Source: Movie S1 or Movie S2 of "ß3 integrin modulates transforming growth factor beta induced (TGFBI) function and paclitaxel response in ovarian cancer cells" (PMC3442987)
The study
The authors compare how human ovarian cancer cells interact with the matrix proteins TGFBI, periostin and fibronectin, which integrin receptors are involved, and how these affect the response to the drug paclitaxel.

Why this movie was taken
To check how cells behave on the protein coatings used in the adhesion tests. An SKOV3 ovarian cancer cell is filmed in serum-free medium on a coated dish. The coating is recombinant TGFBI (Movie S1) or fibronectin (Movie S2, by its caption; the main text cites the movies for TGFBI and periostin). No drug or knockdown is mentioned. Single panel, bright-field, no fluorescent marker, 10X objective, one frame every 2 min. The printed clock (h:min:s) runs from 00:00:00 to 06:38:00. No scale bar is given.

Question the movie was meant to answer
How does the cell behave on the coated surface over the hours after plating, and does its shape or position change?

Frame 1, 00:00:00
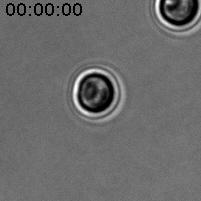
The SKOV3 cell at the centre is an ovarian cancer cell that has recently been put into suspension and plated, and it has not yet spread. It is nearly spherical, with a smooth edge and no lamellipodium, filopodia or blebs, and its thick, rounded body bends light strongly enough to give the dark rim and surrounding rings. A neighbour at the edge of the field is equally round, so this is probably the common state after plating rather than a quirk of one cell.

Detached cells round up because the contractile actomyosin cortex, under the membrane, is no longer opposed by adhesions. In other adherent cells, integrins that bind a matrix ligand cluster, link to actin through talin and vinculin, and signal through FAK, Src and Rac, so that actin polymerisation pushes the membrane outward and myosin pulls against the new adhesions. Serum-free medium removes serum fibronectin and vitronectin, so the coating, TGFBI or fibronectin, should be the main ligand at first, although the cell can secrete its own matrix.

The experiment asks whether this coating supports spreading, polarisation and migration. Bright-field cannot show integrin binding, so whether the cell is already tethered or merely resting on the surface remains open.

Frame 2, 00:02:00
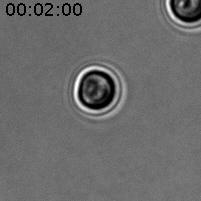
The central cell remains unspread after two minutes, but it already behaves differently from its neighbour, which suggests a firmer hold on the coating. The neighbour slid sideways by roughly a quarter to a third of its diameter while staying round, and its internal pattern changed, so it probably rolled or drifted on few or no load-bearing bonds. Crawling is unlikely without a visible protrusion. The central cell barely moved sideways and kept much the same internal pattern, so it did not obviously roll. Both cells shifted slightly in the same perpendicular direction, which is probably stage or fluid drift rather than migration.

An early integrin tether could explain the central cell's stability, although nonspecific sticking or weaker local flow would look the same. Its outline is slightly less circular along one side, but this is too small to count as spreading. The rim is still thick and no lamellipodium is visible, so cortical tension probably still dominates its shape.

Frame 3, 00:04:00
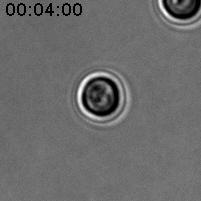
The central cell is still unspread, but it has now moved about a fifth of its diameter without any visible protrusion, so it is probably being carried passively rather than crawling. The neighbour moved too, in a roughly opposite direction, so a shared stage shift cannot explain both movements. Local currents acting on loosely held cells are the likeliest cause. This weakens my earlier suggestion that the central cell has a firmer hold: its stability may only have reflected weaker local flow, and any integrin bonds are probably too few or too short-lived to anchor it.

Its dark internal patches have rearranged somewhat, while their overall layout remains recognisable. Rolling this far would turn a sphere by only about 20 degrees, so slight rolling, sliding and cytoplasmic movement all remain possible. The cell's diameter and thick rim are essentially unchanged, consistent with a tense cortex and no adhesion-driven spreading yet.

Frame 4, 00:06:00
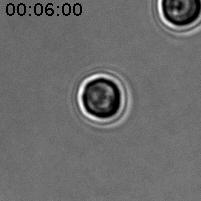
The central cell is still unspread, but its outline has become subtly angular, with short flattened stretches between blunt corners where it was nearly circular two minutes ago. Its diameter is about the same and no thin lamella extends from it, so this is not spreading. Uneven cortical tension, or a few local membrane-cortex bulges too shallow to resolve, could produce it. Early integrin contacts pulling on the cell's underside are also possible, but a single frame cannot separate these, and the departure from a circle is small.

The cell moved only about a twentieth of its diameter, while the neighbour shifted by roughly a sixth, partly toward it, and changed its internal pattern again. The neighbour is therefore probably still rolling or drifting on weak bonds. The central cell's slower movement is compatible with a developing tether, but its drift in the previous interval argues against calling it anchored. Its internal patches also rearranged, so slight rotation or cytoplasmic movement probably continues.

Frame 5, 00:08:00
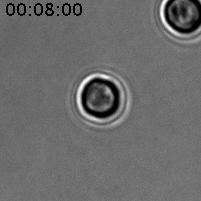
The central cell is still unspread, but it keeps its slightly angular outline, so uneven tension or local bulging of its cortex is now a better reading than a one-frame fluctuation. The clearest flattening lies on the side facing the neighbour, beside a blunt corner. The cell's diameter has hardly changed and no lamella extends from it. The cortex is therefore probably being reshaped locally without net spreading, although slight rotation of an irregular cell could also move the corners.

The central cell moved only about one-thirtieth of its diameter, its second quiet interval in a row, and kept its main internal patches. Meanwhile the round neighbour travelled about a fifth of its diameter, partly toward the central cell, and its internal pattern changed, again suggesting passive rolling or drift. This modestly strengthens the case for a tether under the central cell, but weaker local flow or nonspecific sticking remains possible, and neither cell shows a protrusion that would indicate crawling.

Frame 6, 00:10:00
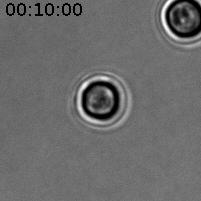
The central cell is still unspread, and its cortical deformation now looks changeable rather than the start of a protrusion. The flattening facing the neighbour has softened and the outline is more evenly rounded, with only blunt corners left. The cell is no wider, perhaps marginally smaller, and has no lamella. Shifting actomyosin tension probably lets the cortex deform and round up again, although slight rotation of an irregular cell could look the same.

The central cell moved about one-fourteenth of its diameter, and the neighbour moved somewhat farther in nearly the same direction. Much of this motion is therefore probably shared stage or fluid drift, so it neither supports nor rules out a tether. The neighbour's small extra movement and altered internal pattern still suggest some rolling or sliding, but the two cells now differ less in mobility than before, which weakens the comparison I used to favour a tether under the central cell.

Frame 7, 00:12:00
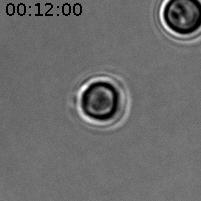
The central cell is still unspread, but its cortex is deforming again. The outline has regained blunt corners and flattened stretches, most clearly on the side facing the neighbour, with no real change in diameter. Angularity that fades and returns within minutes fits fluctuating actomyosin tension or shallow membrane bulging better than steady adhesion-driven spreading, although slight rotation of an irregular cell remains possible.

A small, faint feature has become distinct just outside the rim on the side away from the neighbour. It could be a first short protrusion or a tiny bleb probing the coating, but a particle or a distortion of the diffraction ring would look similar, so it needs to persist or grow before it counts.

The central cell moved by only about one-fiftieth of its diameter, while the round neighbour moved about a tenth, and its internal features shifted within it, suggesting some rolling. This restores some support for a tether under the central cell, without excluding nonspecific sticking or weaker local flow.

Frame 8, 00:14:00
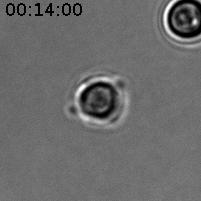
The central cell has begun to put out small surface protrusions, its first clear change beyond cortical wobbling. The faint feature on the side away from the neighbour is now a distinct knob, about 20 degrees further round the rim, and a second has appeared almost opposite, facing the neighbour. A fainter irregularity along another part of the margin may be a third.

Their small, rounded form and appearance within one interval suggest blebs, in which contractile pressure pushes membrane out where the cortex weakens or detaches. That would fit the unstable outline, now more angular. Short actin-driven protrusions touching the coating could look similar at this resolution. Appearance at two sites makes stray debris less likely, though the first knob may have been replaced rather than moved.

The body remains rounded, without a broad lamella, and shifted only slightly. The round, smooth neighbour moved farther, its internal bright spot relocating, so it is probably still rolling. Protrusion therefore precedes spreading here, and integrin involvement remains unproven.

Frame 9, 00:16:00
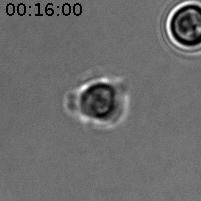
The central cell has begun to spread: its knobs are widening into flatter, thinner margins while the rim of the thick body softens. The knob on the side away from the neighbour has become a broad lobe, two or three times wider along the rim. The knob facing the neighbour has faded into a pale band that continues around that flank. Part of this band was already visible at 14 minutes, so I was too quick to call the cell free of a lamella.

The dark body covers only about 4% less area, and its rim has thinned, as expected if cytoplasm is just starting to move outward and the cell to flatten. Actin polymerisation behind newly formed integrin contacts is the likely driver, perhaps taking over from blebs. The lobe still holds two dense spots side by side, however, so two flattening or merging blebs remain possible. With margins on opposite sides, the cell shows no clear polarity.

Its body hardly moved, while the still-round neighbour drifted about a fifth of its diameter. That strengthens the case for attachment, but not for a particular integrin.

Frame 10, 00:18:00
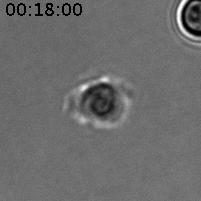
The central cell keeps spreading, now more by flattening than by rapid outward growth. The lobe on the side away from the neighbour has lost its rounded, knob-like outline and become a fainter, straighter-edged margin that runs into the adjoining flank. On the side facing the neighbour, the thin margin reaches slightly farther out, while the rest of the edge has hardly advanced. The body's dark rim is softer and less complete, as expected if the cell is thinning, though a small focus change could contribute.

A bleb would normally round up and retract within a minute or two, so this change favours a sheet held against the coating, probably by actin polymerisation over new integrin contacts. The margin remains uneven and lies on several sides, without a clear front.

The body stayed in place while the still-round neighbour moved about a third of its diameter away, its internal pattern changing. That contrast further supports attachment of the central cell, although stronger flow around the neighbour could contribute.

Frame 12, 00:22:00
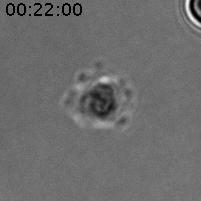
The central cell keeps spreading, pushing its thin margin out unevenly while its thick body stays put and changes little in width. The margin is about a tenth wider overall. It gained most along the flank beside the neighbour-facing side, where only a faint edge existed at 18 minutes, and advanced less elsewhere.

The former smooth band has broken into a patchwork with several small, dense spots. One facing the neighbour persisted throughout, whereas others appeared or vanished within two minutes. These are probably local thickenings such as ruffles or small blebs, produced as actin pushes out some sectors while others fold or retract, though vesicles are possible. A rounded bulge that came and went facing the neighbour suggests that blebbing continues alongside sheet growth, so my earlier note made the handover to actin-driven spreading too clean.

With activity on several sides, the cell has no stable front. Its fixed position fits increasing attachment, while the round neighbour drifted farther out of the field, mostly in the first two minutes.

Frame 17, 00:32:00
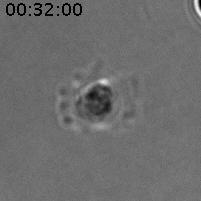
The SKOV3 cell keeps spreading while its edge alternates between pushing out and folding back. It widens by only about a tenth, mainly along one axis and late in the interval, so much of the edge activity produces little net advance. Dark spots appear, shift or vanish within a few minutes around much of the margin, and three now line the flank turned mostly away from the neighbour. Rounded lobes around some suggest blebs. On the flank nearer the neighbour, spots have given way to a faint band parallel to the edge, more like a ruffle or folded lamellipodium.

Actin assembly probably pushes the membrane outward, while weak adhesion and myosin pull let parts lift or retract. The thick body is slightly narrower, with a paler shoulder, consistent with continued flattening, although focus could contribute. It shifted only about a tenth of its width, and protrusions on opposite sides still give it no stable front, so this is spreading without clear migration.

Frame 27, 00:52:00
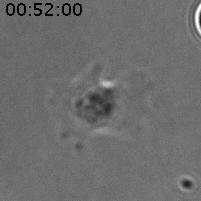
The SKOV3 cell has moved further into spreading, with its margin becoming wider, thinner and mostly quieter. It is roughly a quarter wider along its long axis, after growth on both the neighbour-facing and opposite sides. Edge thickenings were strong all round until about 38 minutes. Most then faded into a pale margin, suggesting fewer ruffles or blebs and a sheet better held to the coating. The side away from the neighbour stayed active: a dense, round knob rose there at 44 minutes and faded by 46, and another rose farther along the edge at 48, fading into two weaker spots by 52. Knobs that appear and fade within a few minutes suit blebs or ruffles, so edge folding or blebbing has not stopped.

The thick body flattened most clearly after 48 minutes. It became paler and merged with its shoulder, exposing granular contents, probably organelles and vesicles around the nucleus. The neighbour's rim stays crisp, so defocus is unlikely to explain all of this.

Growing adhesions probably now share the load of actomyosin tension. The body shifted little and no single front dominates, so there is no clear migration. The still-round neighbour drifted out and back, so attachment differs between these two cells.

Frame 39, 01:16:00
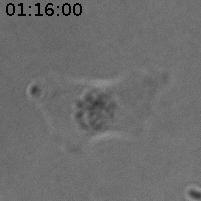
The SKOV3 cell has changed from spreading all round to stretching along one axis. It is now about a third longer, drawn out between two broad corners, and its flanks have pulled in between them. The neighbour-facing corner gained most from about 60 to 68 minutes, and the opposite one from about 64 minutes on. Meanwhile a small projection on one flank retracted, and from 68 minutes the edge there became a long, smooth, slightly concave line. The opposite flank already had such an arc.

Concave edges between anchored corners are typical of contractile cells. Actin probably pushes at the corners, where adhesions hold, while myosin tension draws in the less attached edge between them.

Dense knobs now gather mainly at the corners. The neighbour-facing one faded by 76 minutes as a rounder one appeared opposite, suggesting ruffles or blebs, so the quieter margin I described was only partly lasting. The granular body is paler, consistent with further flattening, and has barely moved. With both ends extended, the cell has an axis but no clear front.

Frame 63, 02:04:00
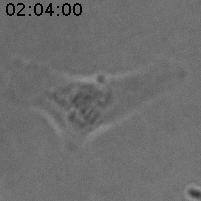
The SKOV3 cell is starting to polarise, turning from a stretched shape with two broad ends into a three-cornered one with unequal ends. On the end away from the neighbour's side, the dense knob fades within two minutes, and from about 92 minutes a wide, thin lamella spreads there, as expected of actin-driven protrusion over new adhesions. Dense knobs still come and go on this end, clearly at about 86 and 114 minutes, so ruffling or blebbing continues alongside sheet growth. The opposite end also lengthens, but its broad outer flank draws in from about 100 minutes, leaving a tapering extension with a long, nearly straight edge. Overall length grows by about a quarter.

Myosin tension probably straightens this flank and deepens the concave edge between the lamella and the smaller third corner. The granular body stays nearly in place until about 100 minutes, then shifts toward the lamella by about a quarter of its former width and spreads out, suggesting that the nucleus and organelles are being pulled that way. The far end has not released, so this is a possible front, not yet migration.

The cell also captures a particle. It drifts in through the medium from about 100 minutes, meets the concave flank at about 108, slides along it toward the tapering end and stops there by 118. It probably sticks to the cell surface.

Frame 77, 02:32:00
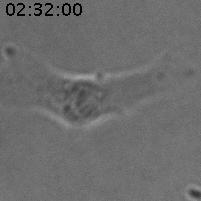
The SKOV3 cell draws in its third corner and becomes bipolar, pulled between two adhesive ends. That corner shortened and blunted mostly between about 128 and 142 minutes, leaving a rounded bulge close against the granular body. Weak adhesions there probably released under myosin tension, while both ends held and kept protruding. The lamella away from the neighbour side now reaches the field boundary, and the opposite end fanned sideways early in the interval, so it no longer simply tapers. The concave flank between them deepened, as expected of a contractile edge.

The granular body became more compact and moved away from the lost corner by roughly an eighth to a fifth of its width, as if pushed or pulled by the retracting edge. It crept toward the lamella by only about a tenth of its width, so the pull in that direction has not clearly strengthened. The cell is elongating under nearly balanced pull, without clear migration.

The captured particle keeps its place on the concave flank, so the edge there is not flowing rapidly past it. A dense knob new at the far lamella by 152 minutes could be a ruffle, bleb or passing particle.

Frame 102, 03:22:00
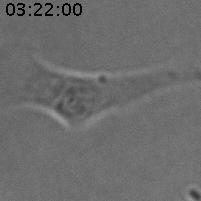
The SKOV3 cell stays bipolar, but its two ends are diverging: the neighbour-side end narrows into a drawn-out arm while the opposite end stays broad. By 03:06 the arm's flared outer edges have pulled in and it reaches the field boundary. Myosin tension probably straightens its sides while a distal adhesion, out of view, keeps hold. Two small dark features in the arm shifted outward, as expected if it is being extended.

The bulge on the flank beside the granular body sharpened into a point by about 02:48, with concave edges on both sides, and kept that shape. I was too quick to say the third corner had been given up: a small adhesion probably persists or re-formed there.

The granular body shifted about a fifth of its width toward the broad lamella and became paler, suggesting further flattening. This modestly revives the idea of a front there, but the arm has not released, so this is not yet migration. The lamella's dense knob vanished by 02:40, so it was transient. The spot on the concave flank remains.

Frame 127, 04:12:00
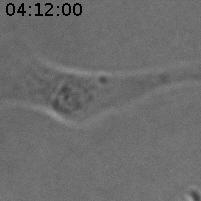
The SKOV3 cell has settled into a slowly changing bipolar state, held at both ends while the pull between them is redistributed. The side corner by the granular body stays pointed until about 03:48, then blunts into a low, rounded bulge with a paler, more continuous edge. Its small adhesion is probably weakening, while flatter margins or lower flank tension could also contribute. On the same flank, the lamella loses its outward flare and its edge straightens toward the field boundary.

A dark feature in the arm slides back toward the body, mainly between 03:30 and 03:48, then holds. This weakens my use of its earlier outward shift as evidence of extension; it may be a vesicle, organelle or ruffle carried inward. The granular body moves only about a tenth of its width toward the lamella, keeping its main internal patches, while the spot on the flank stays put. The arm still reaches the field boundary without visibly releasing, so the cell shows a weak bias toward the lamella but no clear migration.

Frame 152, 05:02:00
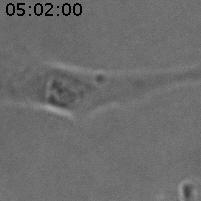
The SKOV3 cell shifts its contents toward the broad lamella while the parts behind draw in, mostly after about 04:46. The granular body then moves roughly a seventh of its width, about equally toward the lamella and away from the side corner. The particle on the nearby flank hardly moves over those minutes, so stage drift is an unlikely cause. The pale line bordering the body turns more upright, so the nucleus and its surroundings probably rotate as they are pulled.

The low bulge retreats toward the cell axis and sharpens again, with a faint gap in its edge. Its adhesion may be sliding or yielding while a very thin margin remains. The body and nearby flank gain contrast, consistent with local thickening under myosin tension, though focus could contribute.

The arm narrows by about a fifth, and its fading dark feature slides farther inward, fastest around 04:46–04:54. The lamella also loses flare on the particle-bearing flank, so it is not clearly advancing. With both ends still reaching the field boundary, internal repositioning strengthens the directional bias without demonstrating migration.

From about 04:42 the thin margin of another cell appears at the edge of the field. A particle that had lain still on the dish there for hours has begun to turn and move, probably carried by that margin.

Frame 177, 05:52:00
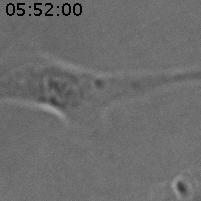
The SKOV3 cell reopens its side corner as a third protrusive site, which weakens the case for the broad lamella as its single front. The flanking edges first extend outward to a sharper point. A small dark spot then flickers at or just beyond the tip from about 05:16 to 05:26, changing place each time, as a ruffle or small bleb on a new protrusion would. From about 05:34 the point opens into a wider gap, with the arm-side edge hooking outward, and a very faint rounded outline bridges the gap until about 05:46. This outline is probably the front of a thin, actin-driven sheet over renewed adhesions. It supports the hidden thin margin I suggested at 05:02, rather than a yielding corner.

The arm narrows and looks denser, as expected of a tensed extension, but still reaches the field boundary. The captured particle moves inward by about a tenth of the original cell diameter while the flank edge beside it hardly moves, so the cell is probably carrying it toward its centre. Beyond it the lamella regains its outward flare, reversing the earlier loss.

The granular body stays nearly in place and becomes paler, suggesting flattening. Its earlier advance has stalled, so the cell is still remodelling without clear migration.

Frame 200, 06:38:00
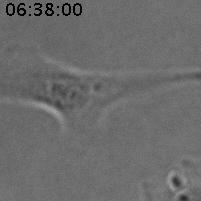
The SKOV3 cell holds its side corner open as a third protrusion and stays poised between several adhesive ends. By about 06:00 the arm-side edge loses its hook, and smooth concave arcs then develop on both sides of the corner, as expected where myosin tension pulls free edges between anchored sites. A dark spot beyond the gap at 05:58, probably a ruffle, and faint lines across it later suggest that a thin sheet still fills the gap and reaches past it.

The granular body drifts by only about a tenth of its width, back toward the arm, so the bias toward the broad lamella weakens further. The arm thins slightly and still reaches the field boundary, and no end visibly releases.

The captured particle moves farther in from a steady edge. It is therefore unlikely to be fixed to the dish. It is probably bound to the cell surface and carried by inward-flowing actin, or already engulfed; bright-field cannot tell which. In fibroblasts, beads bound to the lamellipodium travel inward with the actin (PMC5299216), but much faster than this.

The margin of the other cell advances farther into the field. The darkest body on it is the particle carried there earlier, while dense knobs that rise along it after about 06:26 are probably ruffles or blebs. Protrusion here is therefore not unique to the central cell, which spreads and elongates over the movie without sustained whole-cell migration.

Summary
An SKOV3 cell turns from a rounded, tense body into a flat, elongated one, probably as actin-driven protrusion and new adhesions gradually balance myosin tension. For about 12 minutes it stays round and drifts slightly, with only shallow cortical deformation. Small knobs appear at 00:14, and by 00:16–00:18 some give way to thin margins while the body begins to flatten. From 00:22 to 00:52 the edge alternates between extension and folding, then widens as the body flattens; dense knobs rise and fade at the corners well beyond that. By 01:16 the cell is stretched along one axis, with flanks drawn in between two corners. A broad lamella spreads by 02:04, and the cell is bipolar by 02:32. Later the neighbour-side end narrows into a long arm, while the side corner repeatedly blunts and sharpens, then reopens as a third protrusion, with a flickering tip from 05:16 and a wider gap from about 05:34. Both main ends still reach the field boundary at 06:38. Integrins, actin and myosin are inferred from known biology, not seen.

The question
The movie partly answers the question. Shape change is clear for this cell: it is round at 00:00 and 00:10, has an irregular thin margin at 00:22, is bipolar at 02:32, and is elongated with an open side corner at 06:38. Its contents also change position. After attachment the granular body moves about one original cell diameter, mainly toward the lamella between about 01:30 and 05:20, then stalls and slips back a little. Neither end visibly releases, so this is movement of the body inside a stretched cell, not shown migration of the whole cell. Both ends leave the field, so slow advance or release there could be missed. The study's other available time-lapse shows a different result over the same 06:38: that SKOV3 cell also leaves its rounded state, but keeps a compact body with several thin, knob-tipped arms and never forms a broad sheet. The coatings could explain this, but neither movie's coating is certain and each shows one cell. There is no uncoated control, so spreading cannot be assigned to TGFBI, fibronectin, a particular integrin or matrix made by the cell.

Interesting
First, knob-like protrusions precede flat margins (00:14–00:18) and recur during spreading. Pressure-driven blebs may make the first contacts before actin-driven sheets take over. In mesenchymal precursors only blebs were seen on initial seeding, with blebs and lamellipodia together later (PMC4773234), and some carcinosarcoma cells switch from blebs to lamellipodia on more adhesive surfaces (PMC3989058). I am moderately sure of the sequence here but unsure these are blebs. Faster imaging of membrane and actin markers, with myosin or Arp2/3 inhibition, would test this.

Second, the round neighbour keeps drifting while the central cell spreads, until it leaves the field at about 01:04. Cells may differ in integrin levels, viability or readiness to adhere, or local flow may differ. The contrast is clear, but it involves only two cells. Many cells could be tracked with viability and surface-integrin labels under controlled flow.

Third, the cell captures a drifting particle at its edge (01:48–01:58) and later moves it inward from that edge, by about a third of the original cell diameter by 06:38. Slow inward actin flow on the surface or engulfment could do this. The capture and movement are clear, the mechanism is not. Beads of known coating with an actin marker and a membrane dye would separate the two.

Fourth, the side corner weakens and then reopens near its former place (02:32–05:52). Residual adhesions or matrix left on the dish could mark a site for renewed protrusion. This is tentative, as a very thin margin may never have left. Paxillin imaging in TIRF, with labelled matrix, would show whether the same adhesions persist.

